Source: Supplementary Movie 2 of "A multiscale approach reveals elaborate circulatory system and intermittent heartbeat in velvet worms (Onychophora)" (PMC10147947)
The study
The authors describe the circulatory system of the velvet worm Euperipatoides rowelli (Onychophora) with histology, electron microscopy, X-ray micro-tomography, 3D reconstruction and video of the living heart, a tube running lengthwise along the back.

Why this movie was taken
It records the heart at work. An anaesthetised animal was opened along the ventral midline, covered with a few drops of physiological saline, and the gut and slime glands were pushed aside to expose the heart in mid-body segments. It was filmed through a stereomicroscope at 24 frames per second; no dye or fluorescent marker is mentioned. Top: greyscale view of the tissue, with the heart running roughly left to right. Bottom: a plot of diameter (axis 100 to 250 µm) against time (ticks at 1 to 6 s). There is no scale bar on the image; which end is anterior is not labelled, and playback speed is not stated.

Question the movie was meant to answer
How does the diameter of the heart change over time, and how does the fluid inside it move?

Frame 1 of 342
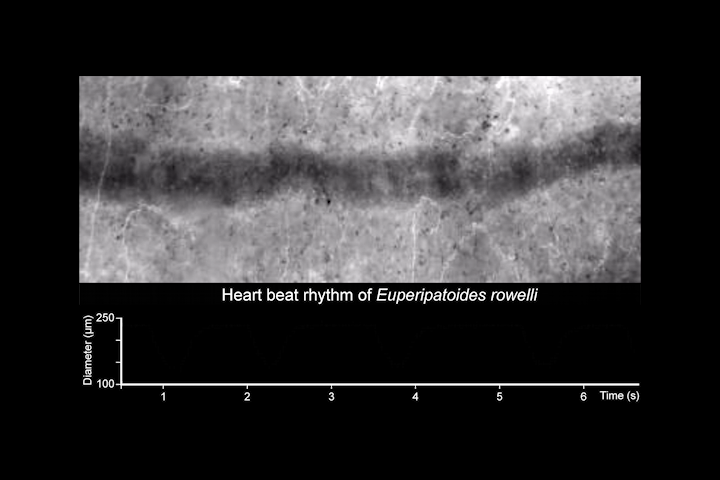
The heart of this velvet worm is a muscular tube along the back, the pump of an open circulation. In onychophorans generally, its thin wall carries circular to oblique muscle, and paired slits called ostia let haemolymph in from the surrounding pericardial sinus. When the wall muscle contracts, the lumen narrows and the ostia close, so haemolymph is driven along the tube, mainly toward the head. When the muscle relaxes, elastic tissue suspending the heart probably helps reopen it, drawing haemolymph back in. Blood then returns to the sinus through body spaces rather than through closed veins.

Here the heart crosses the mid-body as a dark, continuous band, probably because its fluid-filled lumen reflects less light than the paler tissue beside it. The thin bright threads nearby are probably air-filled tracheae, which bring oxygen directly to tissues. Dark specks could be pigment or cells, and cannot yet be used as flow tracers.

The heart is broad along most of its exposed length, with no sharp constriction, which suits a relaxed, filled state. One frame cannot establish the phase, and the diameter trace has not yet started. The recording will test how far and how fast the wall moves, whether segments contract together or in a wave, and which way the haemolymph travels.

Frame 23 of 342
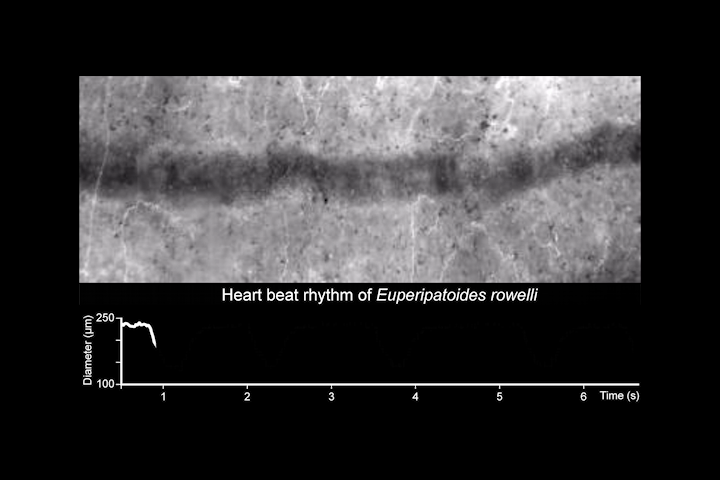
The heart has gone from its relaxed, filled state into the start of systole. The diameter trace holds near 235 µm until about 0.8 s on the plot clock, confirming that the heart began in diastole, then drops to roughly 190 µm within about 0.1 s. If the tube stays round, that already removes about a third of its cross-section. This sudden onset suits near-synchronous activation of the wall muscle, probably by nervous or pacemaker input, rather than slow elastic collapse.

The dark lumen narrows from both sides along much of the exposed heart, so several segments are contracting within this interval; any travelling wave is too fast or subtle to identify here. The arched trachea beside the heart shifts toward it, suggesting that the contracting wall pulls on its attachments. That stretch could store energy for refilling.

Haemolymph movement can be read from two faint pale particles in the lumen, probably haemocytes. Through diastole they drift slowly toward the oblique end of the exposed heart, where it bends, and almost stop; the faster covers about 0.4 heart widths. As the wall fires, both jump about 0.3 widths the same way. The first squeeze therefore nudges fluid along its diastolic drift, perhaps because outflow at the other end has not yet opened. Ostial closure is not visible.

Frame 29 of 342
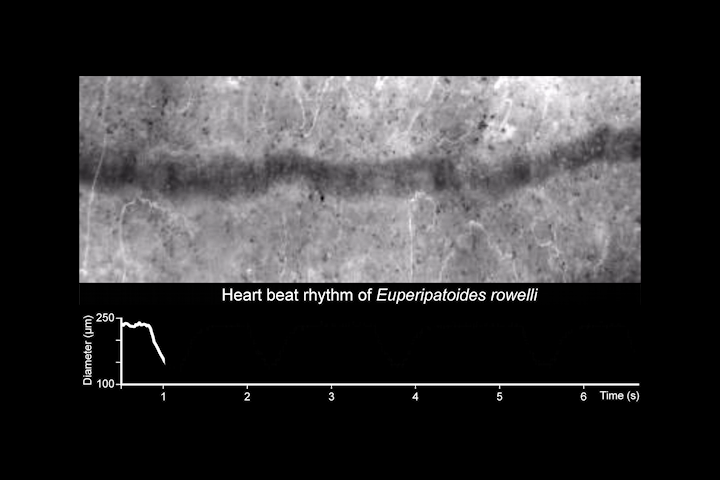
The heart is still in systole and nearing its narrowest so far, its wall muscle continuing to shorten against a shrinking column of haemolymph. The diameter falls from about 190 to 152 µm by 1.0 s on the plot clock; if the tube stays round, nearly 60% of its resting cross-section has gone. After the abrupt first drop, narrowing proceeds at roughly three-quarters of that speed. Probably the muscle is nearing its shortening limit, or stretched attachments increasingly oppose it.

The squeeze now drives haemolymph along the tube. One pale particle in the lumen, probably a haemocyte, stops its drift toward the oblique end, turns round and is swept toward the straight end, covering about two resting heart widths within 0.1 s and leaving the exposed stretch. Tissue beside it moves only a small fraction of that distance, so this is flow rather than wall movement. Onychophoran hearts are thought to pump mainly forward, so the straight end is probably anterior, but one cell in one contraction is thin evidence.

The exposed heart narrows along its length without an obvious moving constriction, supporting near-synchronous contraction at this resolution. Tracheae on both sides are drawn inward, strengthening the idea that contraction loads the surrounding tissue, which could help reopen the heart. The state of the ostia remains unresolved.

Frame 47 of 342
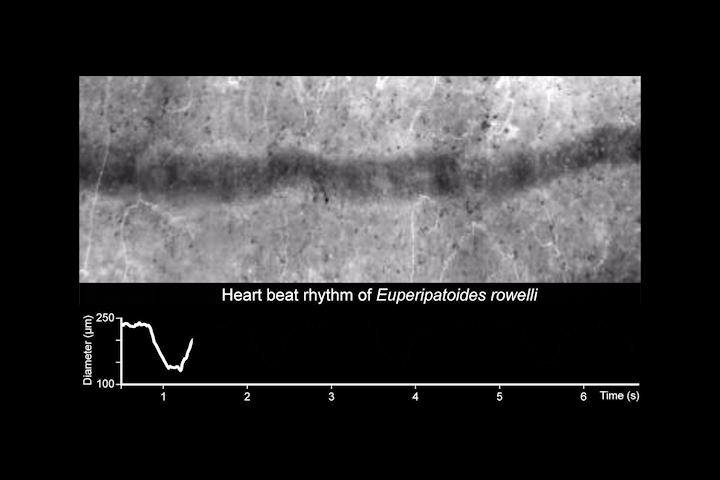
The heart has finished systole and is already refilling. Its wall muscle narrowed the tube to about 135 µm by roughly 1.05 s on the plot clock, leaving about one-third of the resting cross-section if it stays round. It held that width for some 0.15 s, then widened to about 200 µm by 1.35 s. The brief hold suggests that the muscle stayed active after reaching its shortening limit.

Reopening is about as fast as contraction, and circular muscle cannot push its own tube open. As the heart widens, the arched tracheae beside it move back outward, so the stretched surroundings are probably recoiling and pulling the relaxing wall apart. This supports the earlier idea of stored elastic energy, though active suspensory muscle or inflow pressure could contribute.

The exposed length widens broadly together, with no obvious travelling wave. Refilling presumably draws haemolymph through open ostia, but neither the slits nor the inflow can be seen.

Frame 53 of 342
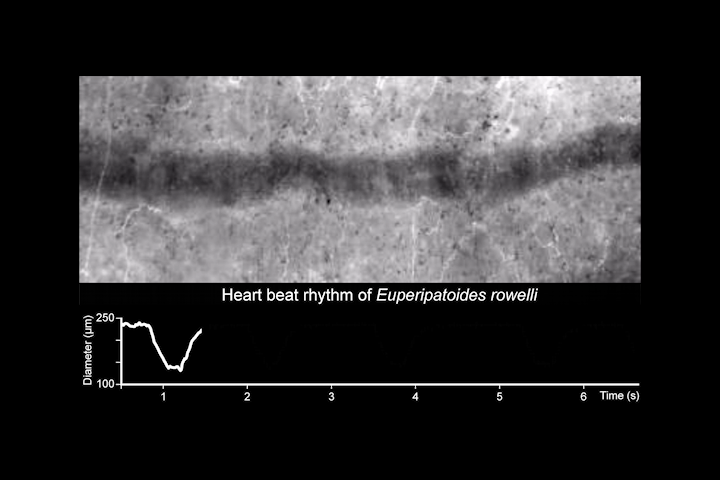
The heart is in the last, slower part of refilling. It widens from about 200 to 220 µm by 1.45 s on the plot clock, less than half the rate of early reopening. If the tube stays round, it has regained nearly 90% of its resting cross-section.

This tapering suits elastic recoil: the stretched suspension pulls hardest when the heart is narrowest and loses force as the wall nears its resting position. The arched trachea beside the heart supports this by moving back outward with the adjacent wall, almost to its resting place. A falling pressure difference across the ostia, or residual tension in the wall muscle, could also slow filling, and the trace alone cannot separate them.

The exposed segments continue to widen together. Most pale specks over the heart travel with the wall, so they probably belong to the wall or to tissue lying on it rather than to the haemolymph. No free cell can be followed in this interval, so which way fluid runs during refilling is still open.

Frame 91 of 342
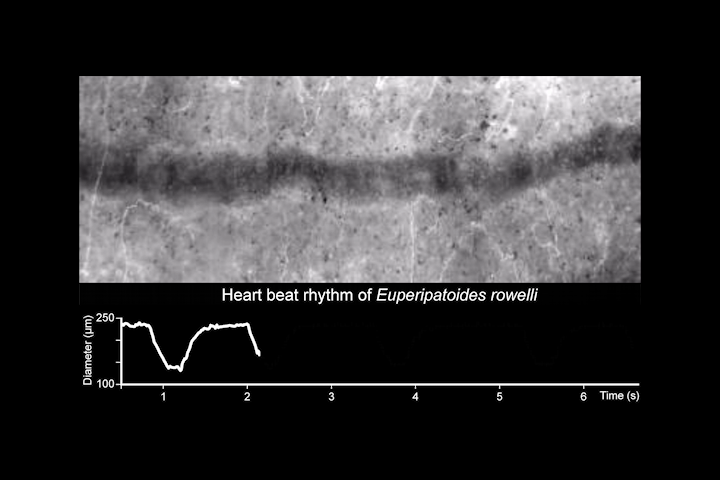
The heart has completed its first full cycle and begun a second systole. It refills to about 230 µm by 1.6 s on the plot clock, then rests nearly unchanged until 2.0 s, recovering its starting diameter of about 235 µm. Wall muscle and suspension have probably reached a mechanical balance, so the pause adds little volume but gives the muscle time to recover.

Haemolymph keeps moving while the wall rests. A pale particle in the lumen, probably a haemocyte, passes from the oblique stretch toward the straight end, the way systole swept the first cell. It covers about one heart width and slows to under half its speed before the muscle fires. Viscous drag would stop such a narrow column almost at once, so a lingering pressure difference, perhaps from segments beyond view still filling, probably drives it.

The next contraction is abrupt again: the plot falls to about 170 µm by 2.15 s, slightly ahead of the pictured heart, which is near 185 µm. Onsets are about 1.2 s apart, or roughly 50 beats per minute on that clock. Because the heart waits at full width before firing, timing is probably set by a pacemaker or nerve rather than by filling alone, though slow stretch sensing remains possible.

The arched trachea stays still through the pause and moves toward the heart only as it contracts, strengthening the mechanical link.

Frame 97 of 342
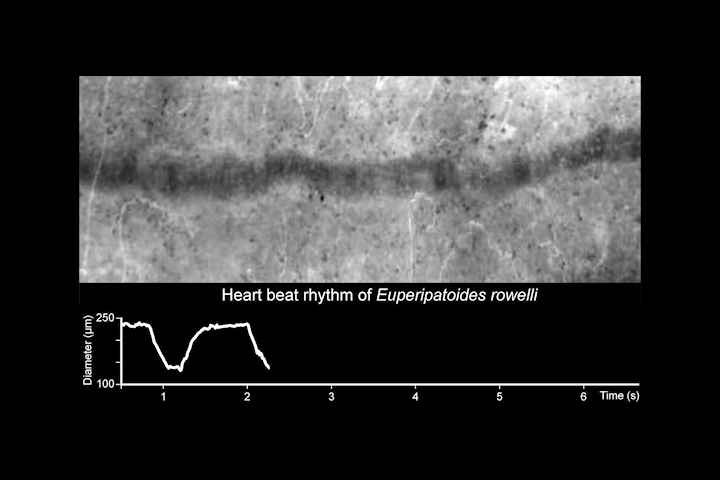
The heart is late in its second systole, which runs much like the first. The plotted diameter drops from about 170 to 137 µm by 2.25 s; the line runs a few frames ahead of the pictured heart, which is still narrowing through about 155 µm. The plotted value is close to the first beat's minimum and again about one-third of the resting cross-section if the tube stays round. Narrowing again slows to roughly half its initial speed, after a small bend in the trace near 2.15 s.

This repeat makes the two-speed contraction a likely property of the heart rather than chance. The similar endpoint suits a limit set by muscle shortening and elastic load, though two beats starting from the same filled width cannot separate these from equally strong activation.

The exposed segments still narrow together, and tissue on both sides is drawn toward the wall, so the surroundings are probably being loaded for the next refill. No cell can be followed along the lumen in this short interval, so it neither supports nor weakens the flow direction seen in the first systole.

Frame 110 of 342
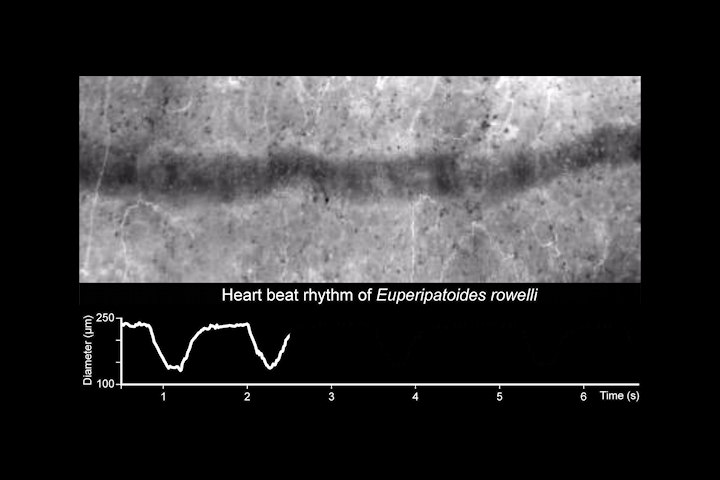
The heart has switched from its second systole to refilling after only a short pause. On the plot the wall bottoms out near 137 µm at about 2.27 s and turns round almost at once, reaching roughly 210 µm by 2.5 s; the pictured heart, a few frames behind, has reopened to nearly 190 µm.

The first beat held its plotted minimum for some 0.15 s, so this hold looks much briefer at the plotted site. Averaged along the exposed heart the contrast shrinks: the tube stays near its minimum for about eight frames, against ten before, and the whole contraction is shorter by about 0.05 s. All exposed segments share that shortening, so the wall muscle probably stayed active slightly less long in this beat, but much of the missing hold belongs to one site on the wall.

As the heart widens, the arched trachea moves back outward and nearby tissue slides slightly along the axis, again consistent with elastic recoil. The exposed segments reopen broadly together. No free cell can be followed during this fast phase, so the direction of early refilling flow is unknown.

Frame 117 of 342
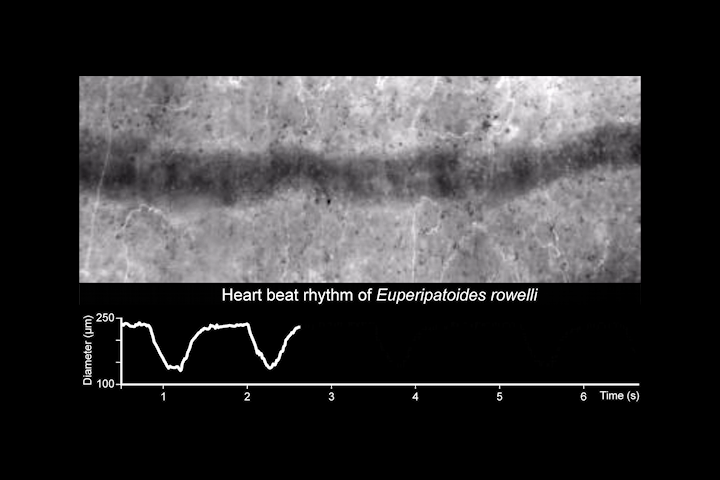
The heart is finishing its second refill, and the wall's expansion is tapering off as in the first beat. It widens from about 210 to just under 230 µm by 2.63 s on the plot clock, well below the early reopening rate; if the tube stays round, about 95% of its resting cross-section is back.

From the start of reopening to about 230 µm took close to 0.4 s in both beats, although the first held its minimum longer. Refilling therefore seems to follow its own time course, however long the muscle stayed contracted. That fits recoil of a loaded suspension from a similar minimum width, though similar muscle relaxation or inflow could give the same match.

Fluid runs fast along the tube as it fills. A pale particle in the lumen, probably a haemocyte, rushes toward the straight end by about a third of a heart width from one frame to the next, at least five times the speed seen late in the previous diastole. Filling here therefore includes inflow along the tube from the oblique end, in the direction systole swept the first cell. Entry through ostia may add to it, but no open ostium is visible.

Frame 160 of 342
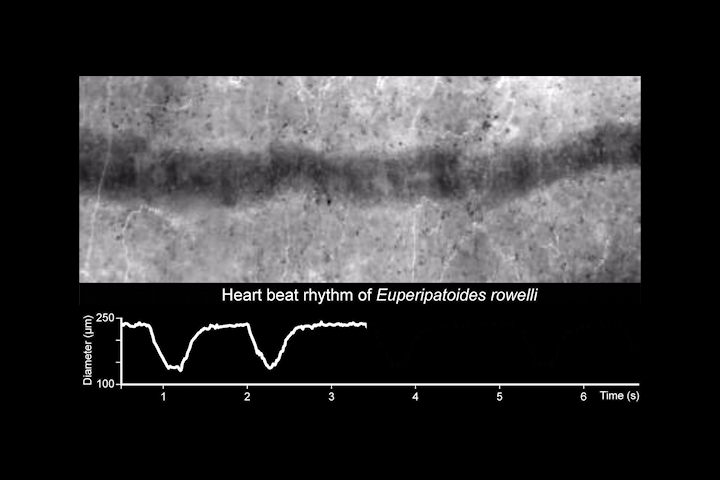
The heart is holding in a long diastole: it refilled fully, yet its wall muscle has not fired again. After creeping up to about 235 µm, the diameter stays within a few micrometres of that width to 3.4 s on the plot clock. The arched trachea and the wall stay nearly still, so the muscle and its suspension are probably balanced, with no further loading.

The haemolymph inside is not still at first. Pale particles, probably haemocytes, run toward the straight end and slow smoothly; one travels about 1.5 heart widths, stops about 0.7 s after the middle of refilling, then edges slightly back. The forward flow left over from refilling therefore dies away within the pause, probably as pressure evens out along the tube.

This pause has already lasted about 0.75 s, against some 0.45 s after the first beat, and 1.4 s have passed since the last contraction began. My earlier 50 beats per minute was therefore one interval, not a steady rate. Because the same full width did not trigger a beat after the same delay, a simple stretch trigger looks less likely. The pacemaker or its nervous input probably varies, perhaps because of anaesthesia or dissection.

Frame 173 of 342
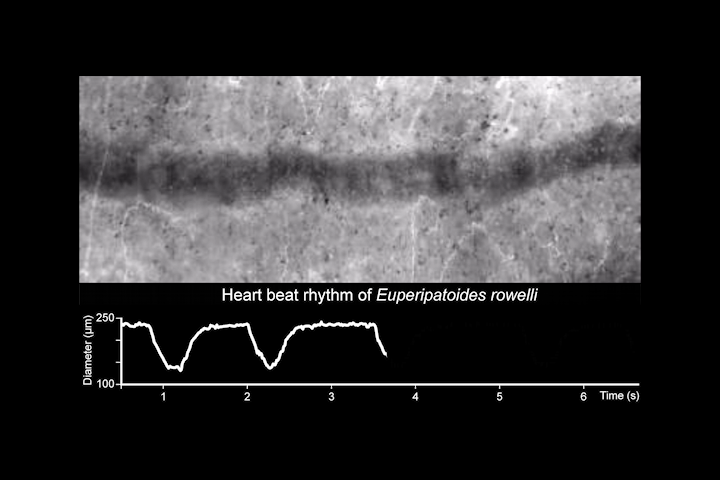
The heart has ended its long diastole and begun a third systole. The wall muscle fires at about 3.5 s on the plot clock, and the line falls from 235 to roughly 165 µm by 3.66 s. The drawn line now leads the tissue by about five frames: the pictured heart is only at about 205 µm, so it has just entered the fast part of contraction. On the plot the steepest narrowing again comes first, then the rate slows, much as in the second beat.

This interval was about 1.5 s against 1.2 s before, or roughly 40 beats per minute. The extra time went into waiting at full width, and the heart gained no measurable diameter from it. The longer pause therefore probably added little stroke volume, and variable pacemaker or nerve timing remains the likeliest cause of the irregular rhythm.

The exposed heart narrows broadly together, without a visible travelling wave. The arched trachea moves toward it and dark specks beside the wall slide slightly along the axis, so contraction is pulling on the surrounding tissue again. No cell in the lumen can be followed through this onset.

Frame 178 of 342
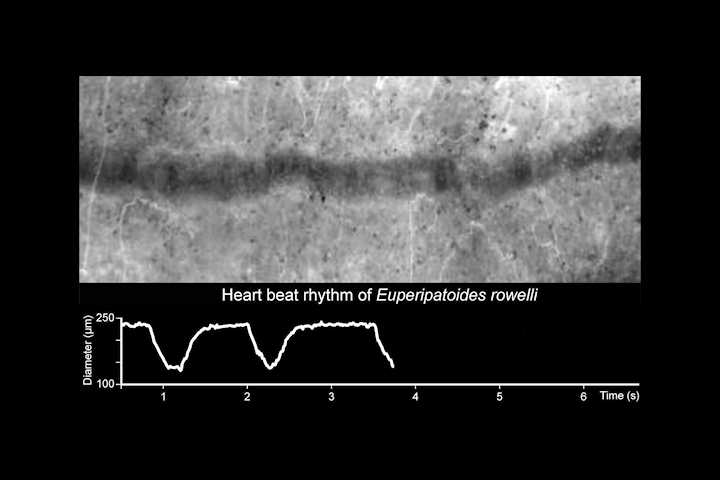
The heart is in the later, slower part of its third systole. The plotted diameter falls from about 165 to 140 µm by 3.74 s; the pictured heart, about five frames behind, narrows from roughly 205 to 170 µm and is still shortening. On the plot the wall reached 140 µm about 0.22 to 0.25 s after firing, much as in the first two beats, despite the longer pause before this one.

The extra rest therefore has not made contraction clearly faster or deeper so far. The muscle had probably already recovered during the shorter pause, so variable timing changes how often the heart pumps more than how strongly each beat contracts. The turning point has not yet appeared, so a deeper minimum remains possible.

The arched trachea is drawn clearly closer as the adjacent wall narrows, again suggesting that the surrounding tissue is being loaded. No cell can be followed along the lumen during this squeeze.

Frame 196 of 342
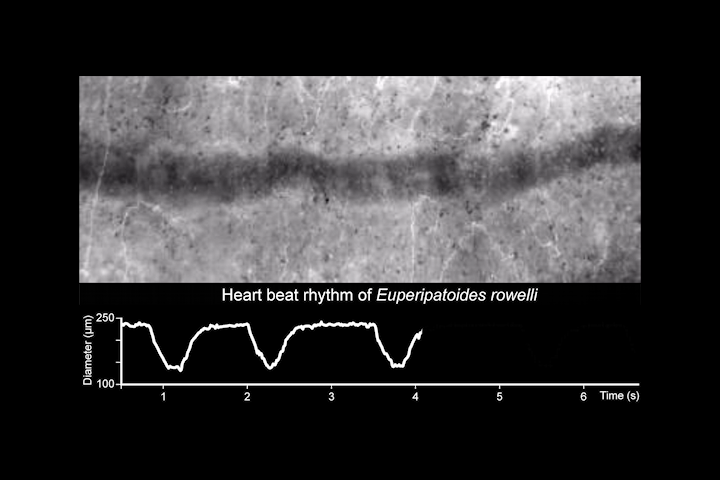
The heart has finished its third systole, held it briefly, and is now well into refilling. The wall muscle stays near 140 µm from about 3.73 to 3.85 s on the plot clock, so the longer rest produced no deeper contraction. Onset to reopening took about 0.35 s, between the first beat and the shorter second, so the duration of contraction varies only modestly.

The plotted tube then reopens to about 220 µm by 4.07 s, while the pictured heart, still lagging the line, is near 195 µm. Expansion is fast at first and slows above roughly 205 µm, a time course close to the earlier refills despite the different holds. That again fits recoil of a similarly loaded suspension. The neighbouring tracheal arches ease outward as the exposed segments widen together. No free cell can be followed in the lumen during this fast phase.

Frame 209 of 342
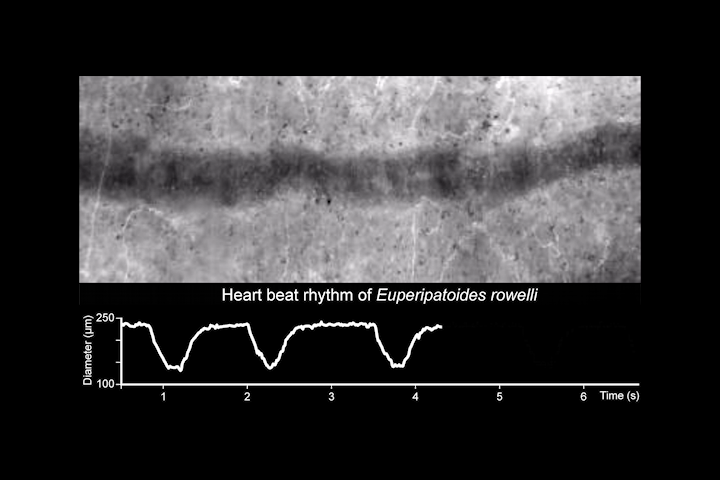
The heart has completed its third refill and is settling into diastole. It widens from about 220 to 227 µm by roughly 4.15 s on the plot clock, then barely changes, ending near 230 µm at 4.3 s. If the tube stays round, about 95% of its resting cross-section is back. The last few micrometres will probably return by slow creep, as after the earlier beats.

Reopening to this near-plateau took 0.35 to 0.4 s for the third time, although the hold at minimum and the preceding rest both varied. Refilling is therefore the steadier part of the cycle, as expected if it depends mainly on passive recoil from a similar minimum width, though equally repeatable muscle relaxation is not excluded.

The tracheae and dark specks beside the wall become nearly still as widening stops, so the suspension has probably given up most of its stored load. The haemolymph is still moving: pale particles at separate places in the lumen, probably haemocytes, run toward the straight end, as in the two earlier refills. Because cells far apart share this direction, the whole visible column is probably advancing rather than filling toward one local point.

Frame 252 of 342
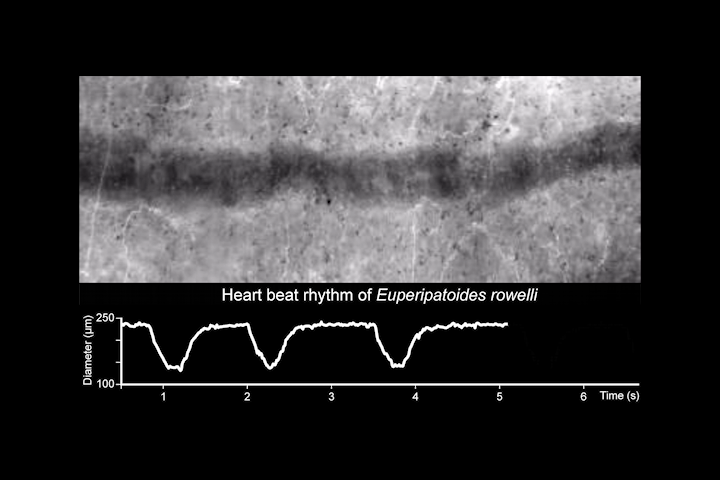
The heart is in another long diastole, with its wall muscle relaxed and no fourth beat yet. It creeps from about 230 to 235 µm by roughly 4.5 s on the plot clock, recovering the last few micrometres as expected, then stays within a few micrometres of that width to 5.1 s. The arched tracheae and wall-side specks hold still, so the wall and its suspension are probably balanced again.

Inside the motionless wall the haemolymph slows, stops and turns back. Three pale particles, probably haemocytes, coast toward the straight end, come to rest together about 0.75 s after the middle of refilling, then begin a slow drift toward the oblique end. The earlier pause showed the same delay before flow stopped, so forward flow seems to last a fixed time after refilling. A small opposing pressure probably then pushes the column back, for example from filled vessels or segments beyond the exposed stretch.

About 1.6 s have now passed since the third contraction began, already longer than the earlier intervals of 1.2 and 1.5 s. The rhythm is therefore slowing over these few beats, while resting width stays constant. That again points to pacemaker or nerve timing rather than filling; deepening anaesthesia or a failing preparation could contribute, but three intervals cannot show a lasting trend.

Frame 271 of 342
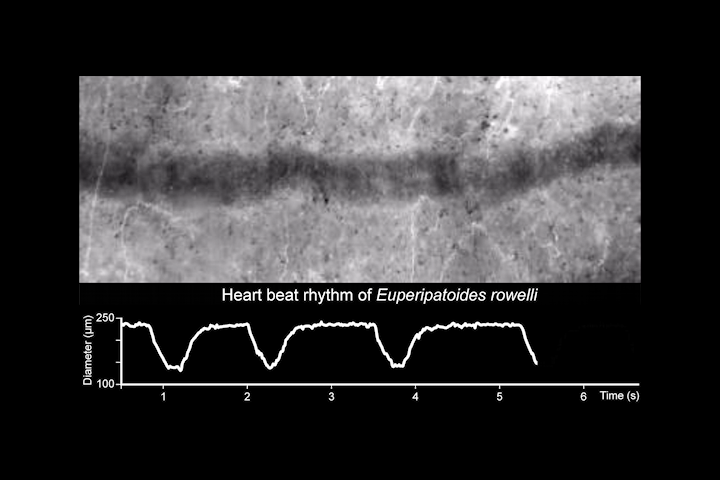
The heart has ended its longest diastole so far with a fourth systole. The wall muscle fires near 5.25 s on the plot clock, and the line falls from 235 to about 147 µm by 5.44 s. The drawn line now leads the tissue by about eight frames, so the pictured heart is only at about 205 µm and still near the start of contraction. The plotted fall is fast and then slower and follows the earlier beats closely, so the longer rest has not visibly strengthened contraction.

This interval was about 1.7 s, after 1.2 and 1.5 s, or roughly 35 beats per minute. If each beat keeps displacing a similar volume, output has fallen by about 30% since the first interval. The slowing therefore probably lies in the pacemaker or nerve.

Until the wall fires, the pale cells in the lumen keep drifting back toward the oblique end, gaining speed to about one body-length of return: half a heart width since they turned. At the onset one of them moves faster the same way, as both tracked cells did in the first systole, then is lost. This back-drift is much shorter than the forward run during refilling, so the net transport stays toward the straight end.

The exposed heart narrows from both sides without a visible wave, and the arched trachea is drawn toward it again.

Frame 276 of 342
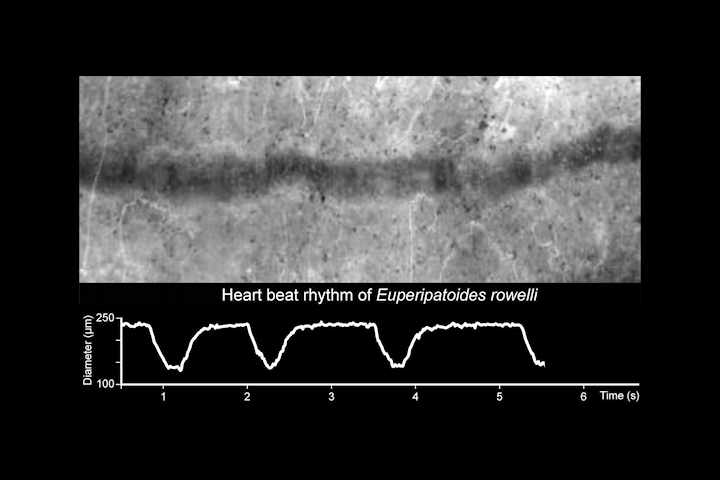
The heart is in the middle of its fourth systole, its wall muscle still shortening. The plotted diameter has already levelled off at 143-146 µm by 5.54 s, but the line runs about eight frames ahead of the tissue: over these frames the pictured heart narrows from roughly 205 to 170 µm and has not yet reached its minimum. The arched trachea confirms this, more than doubling its displacement toward the heart, so the surrounding tissue is still being loaded.

Read on its own clock, the plot shows narrowing ending roughly 0.2 s after firing, followed by a hold, during which active muscle tension probably balances the stretched suspension. Successive beats have bottomed out near 135, 137, 140 and now about 143 µm. Each step is close to the trace's noise, so a slight weakening of contraction as the rhythm slows is possible but not established.

No cell can be followed along the lumen through this squeeze, and the ostia are not visible.

